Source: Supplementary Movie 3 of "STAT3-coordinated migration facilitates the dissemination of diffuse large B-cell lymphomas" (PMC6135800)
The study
The authors ask how DLBCL cells move and spread, using human lymphoma cell lines in 3D collagen gels, mouse xenografts and patient samples.

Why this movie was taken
It is part of an inhibitor test of signalling pathways. SU-DHL-5 or OCI-Ly3 cells in 3D collagen received control DMSO, 1 µM H1152 (ROCK inhibitor), 2 µM pan-JAK inhibitor I, 100 µM S31-201 (STAT3 inhibitor) or 1 µM JQ1 (bromodomain protein inhibitor). In the tracking experiments inhibitors were added 1 h before imaging. Images are greyscale transmitted light; no fluorescent marker is described. Title cards separate segments; the opening card reads OCI-Ly3 with DMSO, pan-JAK inhibitor I or S31-201. The last segment has three panels side by side: DMSO, H1152, JQ1 (its cell line is not printed in the frame seen). Each recording lasts 6 h, with images every 5 min according to the methods; the printed clock, apparently hours:minutes, ends at 06:00. Scale bar 50 µm.

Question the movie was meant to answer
How do the cells move and change shape over 6 h in each treatment, and does any treatment differ from DMSO?

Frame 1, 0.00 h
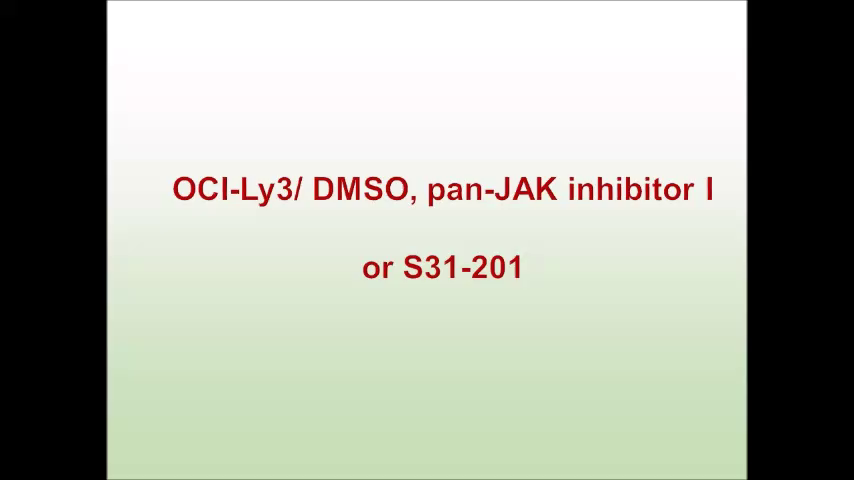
The system is a human B-cell lymphoma line, OCI-Ly3, suspended in a 3D collagen gel. In other work, lymphoid cells in such matrices move in an amoeboid way: they stay rounded, adhere weakly, and drive themselves by cortical contraction. Rho-activated ROCK keeps myosin II phosphorylated, and myosin pulling on cortical actin raises internal pressure, which pushes out blebs or broader protrusions and squeezes the cell body and nucleus through gaps between fibres.

Cytokine signalling may set that contractility. Cytokines such as IL-6 and IL-10 activate JAK kinases, which phosphorylate STAT3, and STAT3 then changes transcription. OCI-Ly3 is known as an activated B-cell-type line with mutant MYD88, whose NF-κB output feeds an autocrine cytokine loop, so its STAT3 is probably active without outside help. Pan-JAK inhibitor I cuts this pathway at the kinases and S31-201 at STAT3 itself, with DMSO as the vehicle control. If the pathway sustains motility, both drugs should leave cells rounder, quieter and less displaced; because the drugs had only about an hour's head start, effects through gene expression could build gradually.

No cells are visible yet: this frame is a title card naming the line and treatments, so their starting shape and activity remain unknown.

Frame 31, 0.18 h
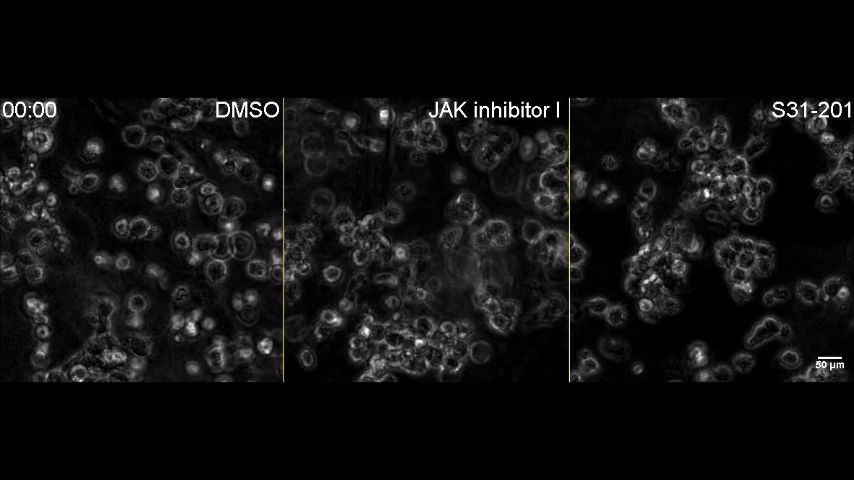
OCI-Ly3 cells start the recording mostly rounded in all three conditions, the low-adhesion shape expected of lymphoid cells in collagen. Sharp outlines lie beside blurred ones because cells sit at different depths in the gel. A few cells depart from a sphere: one in DMSO seems to carry a blunt projection, and an elongated, lobed profile lies among the S31-201-treated cells, though that could be two cells in contact. Such shapes fit cortical contraction pushing cytoplasm outward, but a single time point cannot show whether they are active protrusions.

Cells in DMSO are more scattered, with some groups, while both inhibitor fields contain larger compact clusters. This probably reflects uneven seeding or cells that clumped before embedding; an hour of drug seems short to gather cells through collagen. The clusters matter, since contact with neighbours could itself restrain movement. The printed clock reads 00:00, so this is the baseline and no drug effect on motility can yet be judged.

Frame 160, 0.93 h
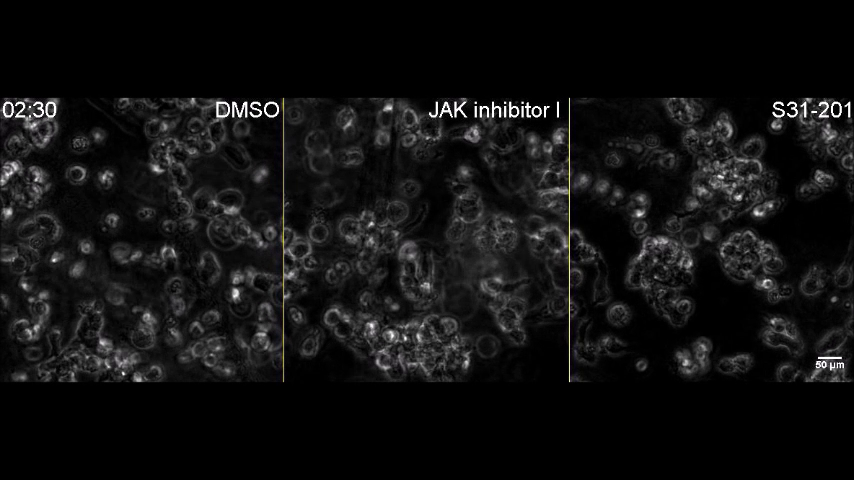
OCI-Ly3 cells in DMSO are actively moving by the printed 02:30. Many single cells change position and outline so much that neighbours are hard to match, while one dark, granular cell stays put, so drift of the whole gel cannot explain it. Some cells join a file extending from the upper group, perhaps following a shared path through the collagen. The earlier suggestion that an hour is too short for cells to gather now looks less secure.

Both inhibitor fields keep their main clusters in place, which suggests less net displacement, although crowding could also cause this. Cells there are not inert: elongated profiles appear beside the S31-201 clusters by 00:45, and an elongated profile or pair emerges centrally with JAK inhibitor by 02:30. Two S31-201 clusters tighten into rounded masses, one by about 01:40 and the other by 02:30. Cell–cell adhesion and cortical tension probably drive this rounding, so STAT3 inhibition has evidently not abolished shape change.

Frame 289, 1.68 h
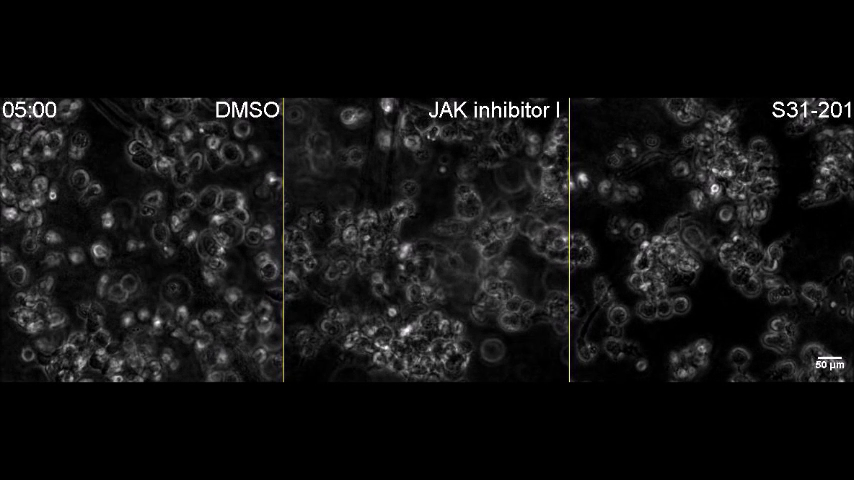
OCI-Ly3 cells in DMSO keep migrating, and their groups are temporary. The file below the upper group breaks up and its cells regroup, while others gather at the lower left by 05:00. Dark, granular cells pull away from the lower cluster by 02:55 and form a curved, elongated profile just above it, which lasts to about 04:35 and meets the cluster again by 04:45. Such shape change fits amoeboid cells that repeatedly polarise, probably through local cortical contraction, though individual cells cannot be followed reliably. The granular cell still has not moved.

Both inhibitor fields retain their main clusters, but local activity is plain. With JAK inhibitor, the central elongated profile is gone by about 03:20 and the left cluster looks denser by 05:00. With S31-201, the round right-hand cluster holds to 03:20, opens from about 03:25 and rounds up again by 04:10. A slender cell leaves the upper cluster from 02:50, its front advancing roughly 60 µm in 50 min with a thin tail behind, and reaches cells at the right edge. Nearby, a large rounded cell splits into two by 04:00, most likely a division. The S31-201 image at 02:40 is out of sequence, so its jump is not movement. STAT3-inhibited cells can therefore still polarise and travel; what is limited is dispersal of whole clusters, and initial clustering still confounds that.

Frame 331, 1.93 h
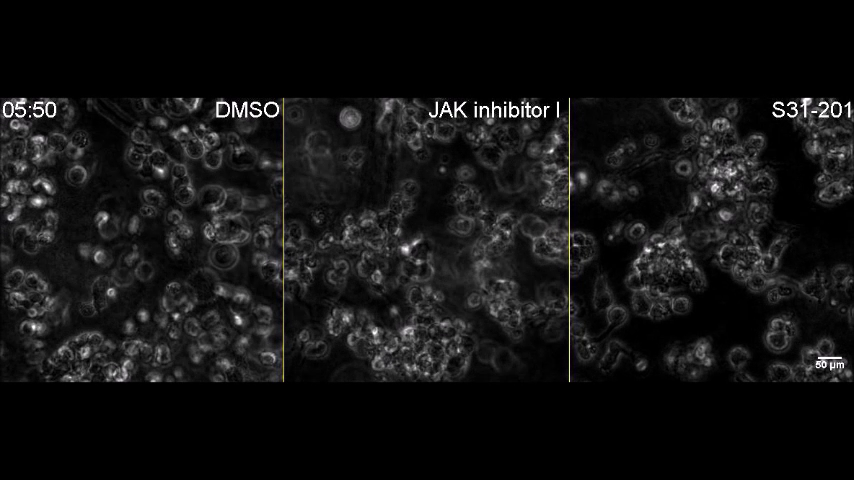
OCI-Ly3 cells in DMSO remain motile late in the recording, and migration again organises them into temporary groups. Below the upper right group a short file re-forms by 05:30 and holds to 05:50, supporting the idea that cells reuse a path, perhaps a gap in the collagen or a trail of contacts. The lower left gathering compacts into a dome by 05:40, while just above it a slender, curved profile lengthens from about 05:30. The granular cell stays fixed throughout. Because control cells now cluster too, compact masses are not specific to drug treatment.

With JAK inhibitor, the main clusters hold their places with modest rearrangement at their edges. With S31-201, the left cluster also holds, but tapered profiles persist at the lower left, and cells form a loose strand between the right cluster and the right edge by 05:40. STAT3-inhibited cells therefore still polarise; what they lack is extensive dispersal. Restraint by neighbours remains an alternative to lost contractility.

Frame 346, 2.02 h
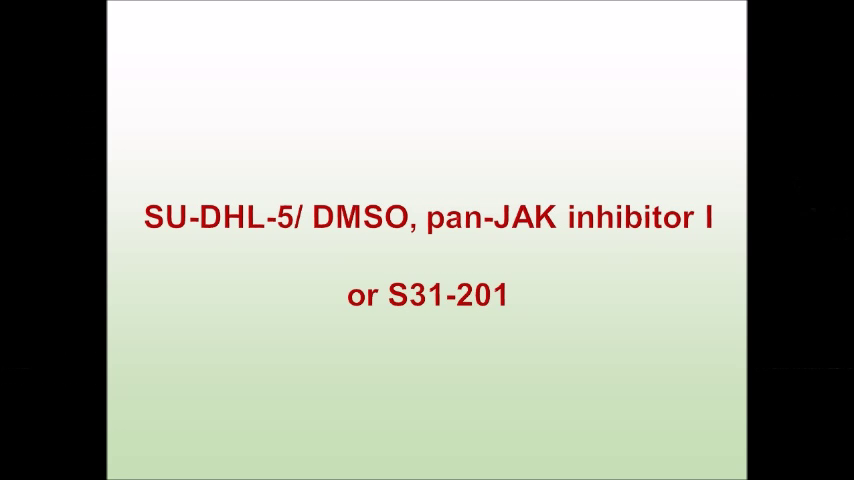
The experiment now turns to a second lymphoma line, SU-DHL-5, given the same DMSO, pan-JAK inhibitor I and S31-201 treatments; this is a title card, so no cells are visible and nothing can yet be said about their movement. The OCI-Ly3 images labelled 05:55 and 06:00 just before it repeat the 05:50 image in all three conditions, so the stillness there is not a late arrest.

In other work, SU-DHL-5 is usually classed as a germinal-centre B-cell-like line, unlike the activated B-cell-type OCI-Ly3. Germinal-centre-type lines generally have weaker NF-κB-driven cytokine loops and often lower STAT3 activity, though this varies between lines. If SU-DHL-5 cells migrate in DMSO but stall with both drugs, JAK–STAT3 signalling probably supports contractility beyond one subtype. If they keep moving, they may activate Rho–ROCK by another route, such as chemokine receptors.

OCI-Ly3 leaves an association, not proof: control cells travelled and regrouped while inhibitor-treated clusters stayed put, but those clusters were present from the start. More evenly dispersed SU-DHL-5 cells would help separate lost motility from restraint by neighbours.

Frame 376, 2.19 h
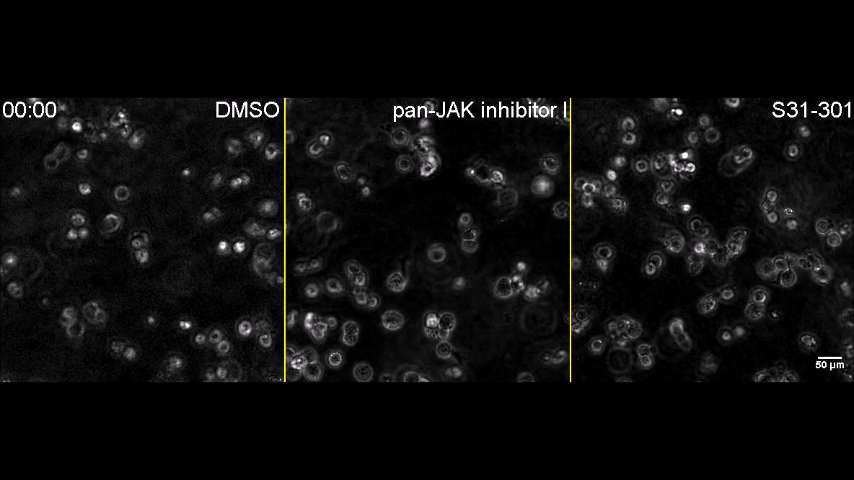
SU-DHL-5 cells begin as mostly rounded, weakly spread cells in all three conditions, the same low-adhesion form as OCI-Ly3. The printed clock reads 00:00, so this is a baseline taken after about an hour of drug, and it shows nothing yet about motility.

The cells lie as singles, pairs and short chains, without the large compact masses seen in the OCI-Ly3 inhibitor fields. Many inhibitor-treated cells therefore have open collagen around them, making this line a better test of whether JAK–STAT3 blockade reduces movement itself. The match is imperfect: DMSO cells look sparser, and STAT3-inhibited cells (labelled S31-301, presumably a misprint of S31-201) form more chains. Pairs could be recent divisions or simple contacts.

A few oval or lobed outlines occur among treated cells, but these may be overlapping neighbours. Small, very bright bodies occur in every field, possibly condensed dying cells or cells out of focus, so they do not by themselves indicate drug toxicity.

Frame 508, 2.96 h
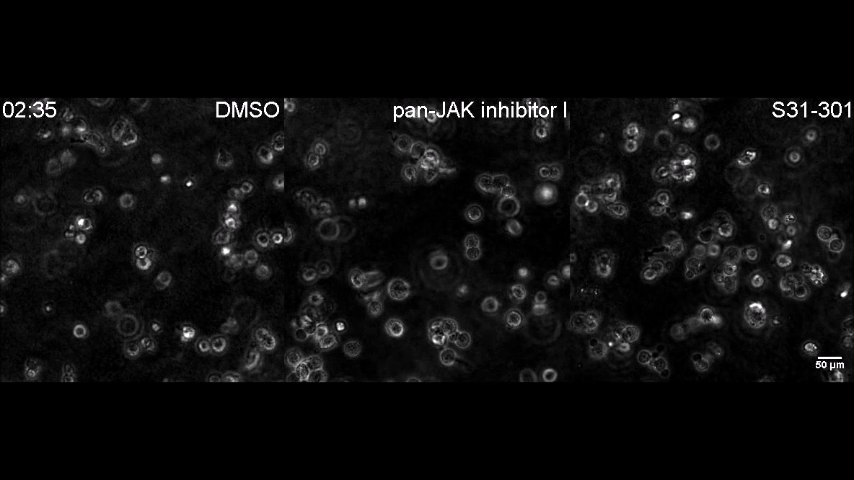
SU-DHL-5 cells in DMSO migrate and regroup within 02:35. Most singles and pairs are hard to match to their starting positions, and from about 01:45 cells gather into a loose file at the right of the field. One central pair stays almost still, so gel drift cannot explain this. A curved, elongated profile near the upper left fits a cell polarising and squeezing between fibres.

JAK-inhibited cells are mixed. A granular cell becomes oval at 00:25 and rounds up again without travelling, and a central pair and large single cell also hold position despite open collagen around them, although some DMSO cells stay put too. The upper cluster stretches into a file by 01:15, then regathers, and elongated profiles appear by 02:35, so contractility is probably reduced at most, not abolished.

STAT3-inhibited cells start out about as restless as controls: in the first hour roughly four in ten cell positions still match after half an hour in both fields. Central cells regroup and a right-hand chain compacts. From about 02:00 their image-to-image change starts to fall, so S31-201 seems to act with a delay of hours. That timing fits either loss of STAT3-dependent proteins or gradual chemical injury.

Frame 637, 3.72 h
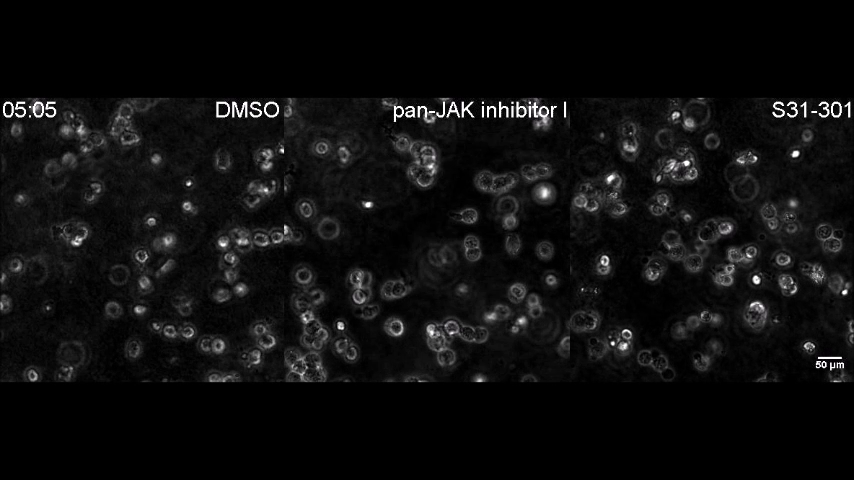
STAT3-inhibited SU-DHL-5 cells come close to a standstill in this interval. Between 02:35 and 05:05 their groups and singles shift less and less, until nearly all cell positions still match after half an hour, against about four in ten in DMSO. Very bright, condensed bodies also become more frequent in this field alone, so the arrest may reflect dying or injured cells as well as lost STAT3 signalling.

Control cells keep migrating and reusing contacts. Their vertical file thins and partly disperses from 03:00, and by 05:05 cells line up in a horizontal row with a pair that has stayed at the field edge. Another short chain assembles near the bottom by 03:50 and largely persists. In the central pair, one cell becomes spindle-shaped at 03:00, rejoins its neighbour, then leaves or moves out of focus by 04:15, while the other round cell remains. Other stationary pairs still argue against gel drift.

JAK-inhibited cells also reorganise. The upper cluster repeatedly stretches and compacts, and a file extends from the lower cluster by 04:40, then shortens. The central pair stays, but the round single cell beside it shows two touching outlines by 05:00, perhaps a division or a second cell arriving from another depth. JAK inhibition alone therefore leaves enough force generation to change shape and regroup.

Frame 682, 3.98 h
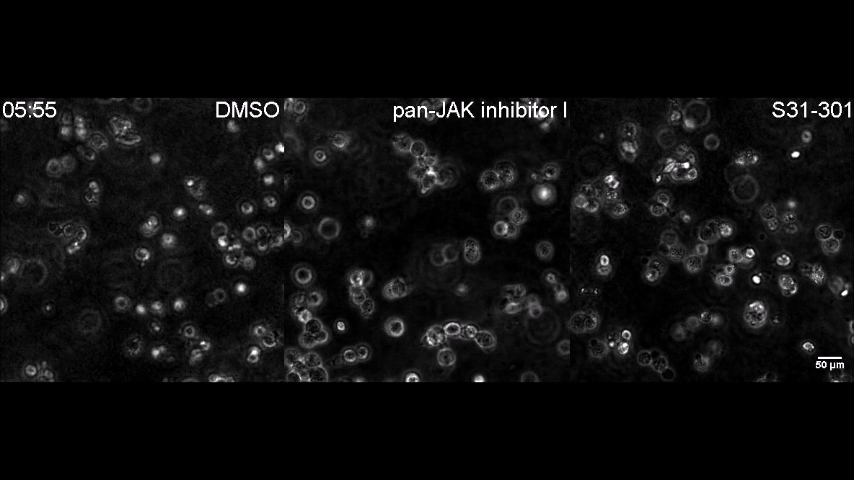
SU-DHL-5 cells in DMSO stay motile to the end of the recording, while STAT3-inhibited cells are virtually frozen. Control cells break the horizontal row by 05:15, regather as a tight knot by 05:25, then join cells at the field edge in a looser group by 05:55. The lower chain also disperses, its last pair parting by 05:50, while another row forms above it. Such rapid exchange fits weak contacts and repeated amoeboid propulsion; cells also blur in and out, probably moving in depth.

JAK-inhibited cells are intermediate. The upper cluster loosens into a file, the lower group lengthens around an elongated cell, and some central cells leave, but several isolated round cells stay put.

With S31-201, almost every group and single keeps its place over half an hour, and the field holds more than twice as many very bright, condensed bodies as in its first hour. Lost STAT3-dependent contractility could stop travel, but such complete stillness, without even local reshaping, also fits injury. In other work S3I-201, the usual name of this inhibitor, alkylates many cellular proteins non-selectively at about this dose (PMC4991483).

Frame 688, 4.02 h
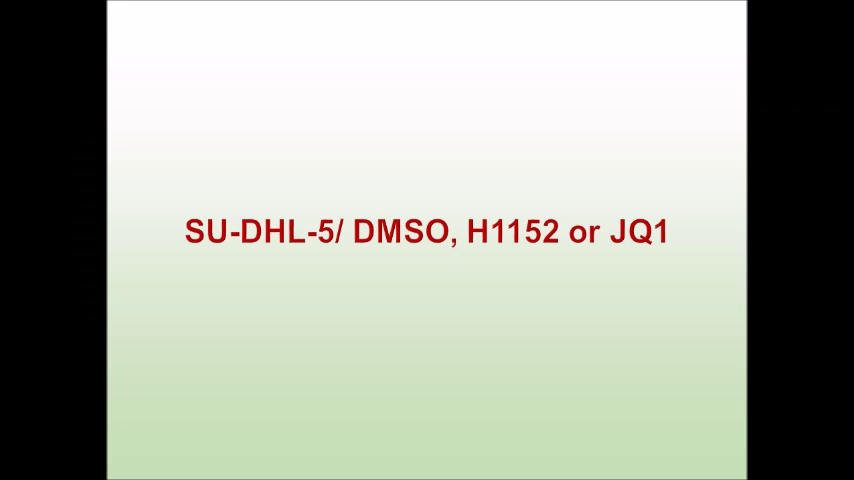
SU-DHL-5 cells finish the JAK–STAT3 comparison with a clear difference over just five minutes. Between 05:55 and 06:00, the lower row of control cells breaks up and many neighbours change place, whereas STAT3-inhibited cells and their groups almost superimpose. JAK-inhibited cells again fall between, rearranging in the upper and lower-left groups while several round singles stay put. The granular, unusually still S31-201-treated cells may lack propulsion, but at 100 µM they could also be injured, so stillness alone does not prove a STAT3 requirement.

The title card keeps the same line but turns to H1152 and JQ1; no cells are visible yet. H1152 blocks ROCK directly, so lost myosin contractility should slow cells early. In other leukocytes, ROCK inhibition can also leave long, unretracted tails. JQ1 displaces BET proteins from acetylated chromatin, so any effect needs transcripts and proteins to decline and would probably emerge more slowly.

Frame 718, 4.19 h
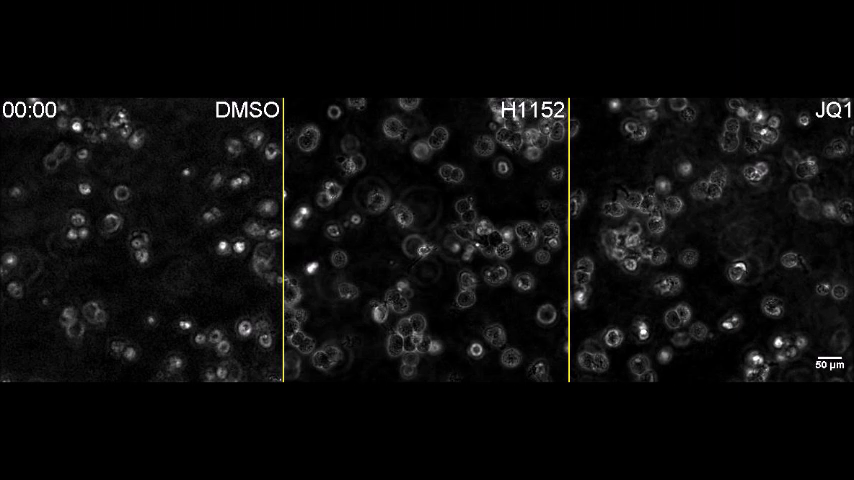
SU-DHL-5 cells begin this comparison rounded in all three conditions, so about an hour of ROCK or BET inhibition has not forced most of them into an elongated, spread form. The printed clock reads 00:00; this is a baseline and cannot yet show whether either drug slows them. The DMSO cells are the same field at the same moment as in the JAK–STAT3 comparison, so they are not an independent control. No long, unretracted tails stand out with H1152, though such tails need a cell that is trying to advance. One oval JQ1-treated cell has a thin dark streak beside it, which could be a trailing process or just gel material.

H1152- and JQ1-treated cells are more crowded than controls, and several press together with flattened contacts, especially in a compact H1152 group. Adhesion or a softer cortex could explain this, but so could seeding density, so neighbours may again restrain movement. Treated cells also look larger and more granular than controls; different focus or magnification could contribute, so swelling cannot be inferred. Very bright, possibly dying cells occur in every condition.

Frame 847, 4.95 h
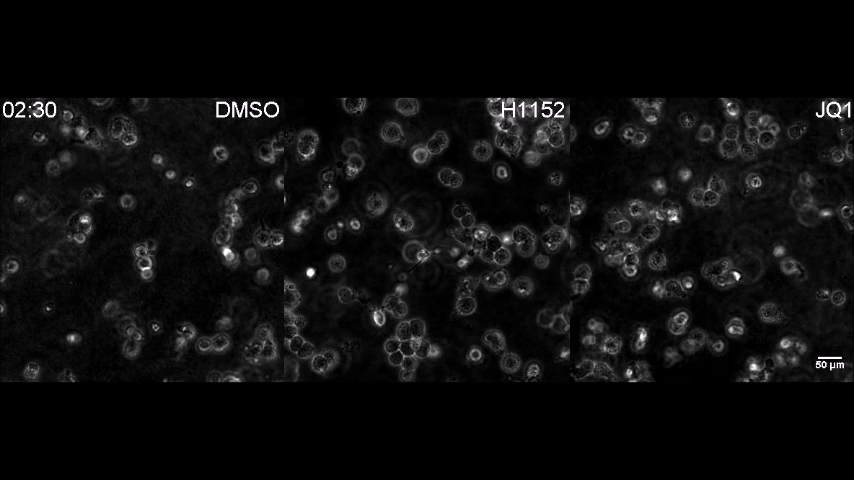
ROCK inhibition nearly stops SU-DHL-5 cells from travelling, while control cells keep migrating and JQ1-treated cells still reorganise. With H1152, nine in ten cell positions still match after half an hour. Isolated cells in open collagen stay put too, and the similarly crowded JQ1 cells do not freeze, so restraint by neighbours is a weak explanation. The stillness is present from the first 25 minutes, as expected if ROCK's support of myosin contractility is lost directly.

These stalled cells are not inert. In the compact lower group, one large rounded cell elongates at 01:30 and is two smaller daughters by 01:35, so it can still divide. Beside it an isolated cell becomes teardrop-shaped and by 02:00 carries a thin dark process, about 40 µm long, toward its neighbours. Protrusion or an unretracted tail could produce this, but the cell body does not advance.

In DMSO, cells on the right converge from about 01:40 and form a file by 02:30. A third cell joins the otherwise stationary central pair, probably arriving from another depth. With JQ1, the left cluster rearranges and several neighbours change place, while some singles remain. Existing motility proteins probably still suffice, so any BET-dependent slowing may come later.

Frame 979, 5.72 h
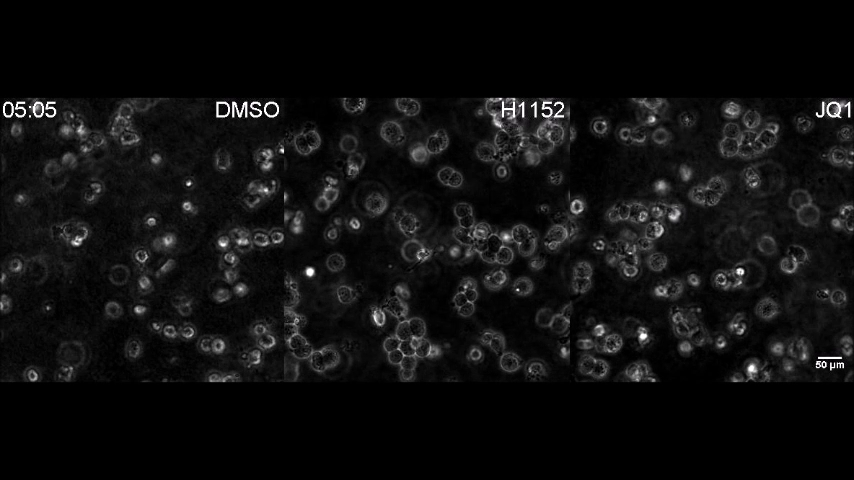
ROCK-inhibited SU-DHL-5 cells remain nearly stationary, which strengthens the case that ROCK-dependent contractility powers their travel. The compact lower group, the neighbouring pairs and several isolated cells still match their 02:30 positions. Stalled cells still divide, however: in a second small group low in the field, a large cell develops a waist by 03:30 and is two smaller cells by 03:50. The teardrop cell keeps its thin dark process to about 04:00 and has largely withdrawn it by 04:15 without moving its body. The drug therefore removes travel more than it removes division or local shape change.

Control cells keep exchanging neighbours. Their right-hand file breaks up by 03:20, a left-hand file forms by then and partly regathers, and a lower row assembles by 03:50 and largely persists. The central pair turns and elongates, then separates by 04:15, so one of its cells had only paused while the other stays. A slender cell there at 05:05 fits renewed polarisation.

JQ1-treated cells still reorganise: the left cluster's upper edge becomes a row while the upper group stays compact. No delayed arrest is evident, so BET inhibition probably leaves enough motility machinery in place over this period.

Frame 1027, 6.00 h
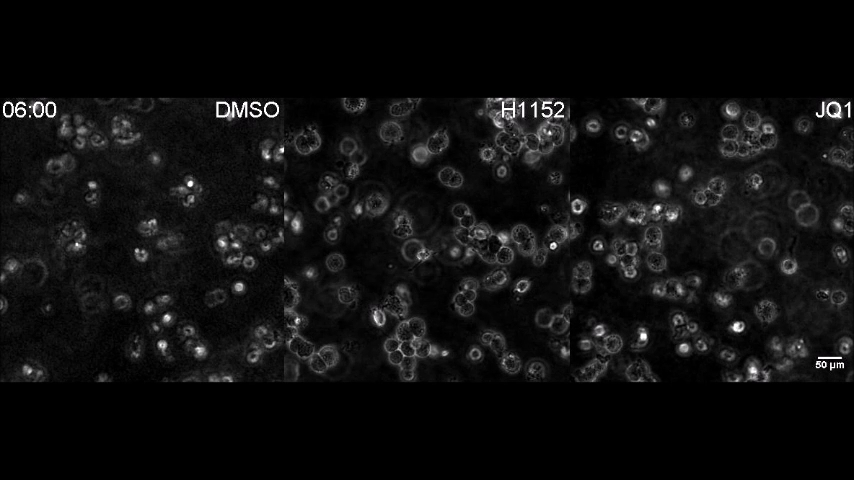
ROCK inhibition holds SU-DHL-5 cells almost in place to the end, while control cells keep trading neighbours within minutes. In DMSO, the lower row comes apart by 05:25, and its remaining pair disperses by 06:00. The right-hand row tightens into a knot by 05:25 that loosens and regroups. Control motility is not universal, however: granular groups in the upper left barely travel, so cells differ in propulsion or adhesion.

With H1152, the compact lower group and most isolated cells match their 05:05 positions; about nine in ten positions persist over half an hour, against four in ten in DMSO. Only local reshaping and a few small bright bodies appearing or vanishing are left, and bright bodies do not accumulate, so widespread death is unlikely. Lost ROCK-driven myosin contractility is the likeliest cause.

JQ1-treated cells still rearrange in the left and lower groups, though the upper group and several singles hold. One rounded cell ends with a thin dark streak, possibly a trailing process. BET inhibition therefore causes no clear arrest within 6 h. In other work JQ1 did slow SU-DHL-5 cells in collagen (PMC8508075), so a modest effect could be hidden here without tracking.

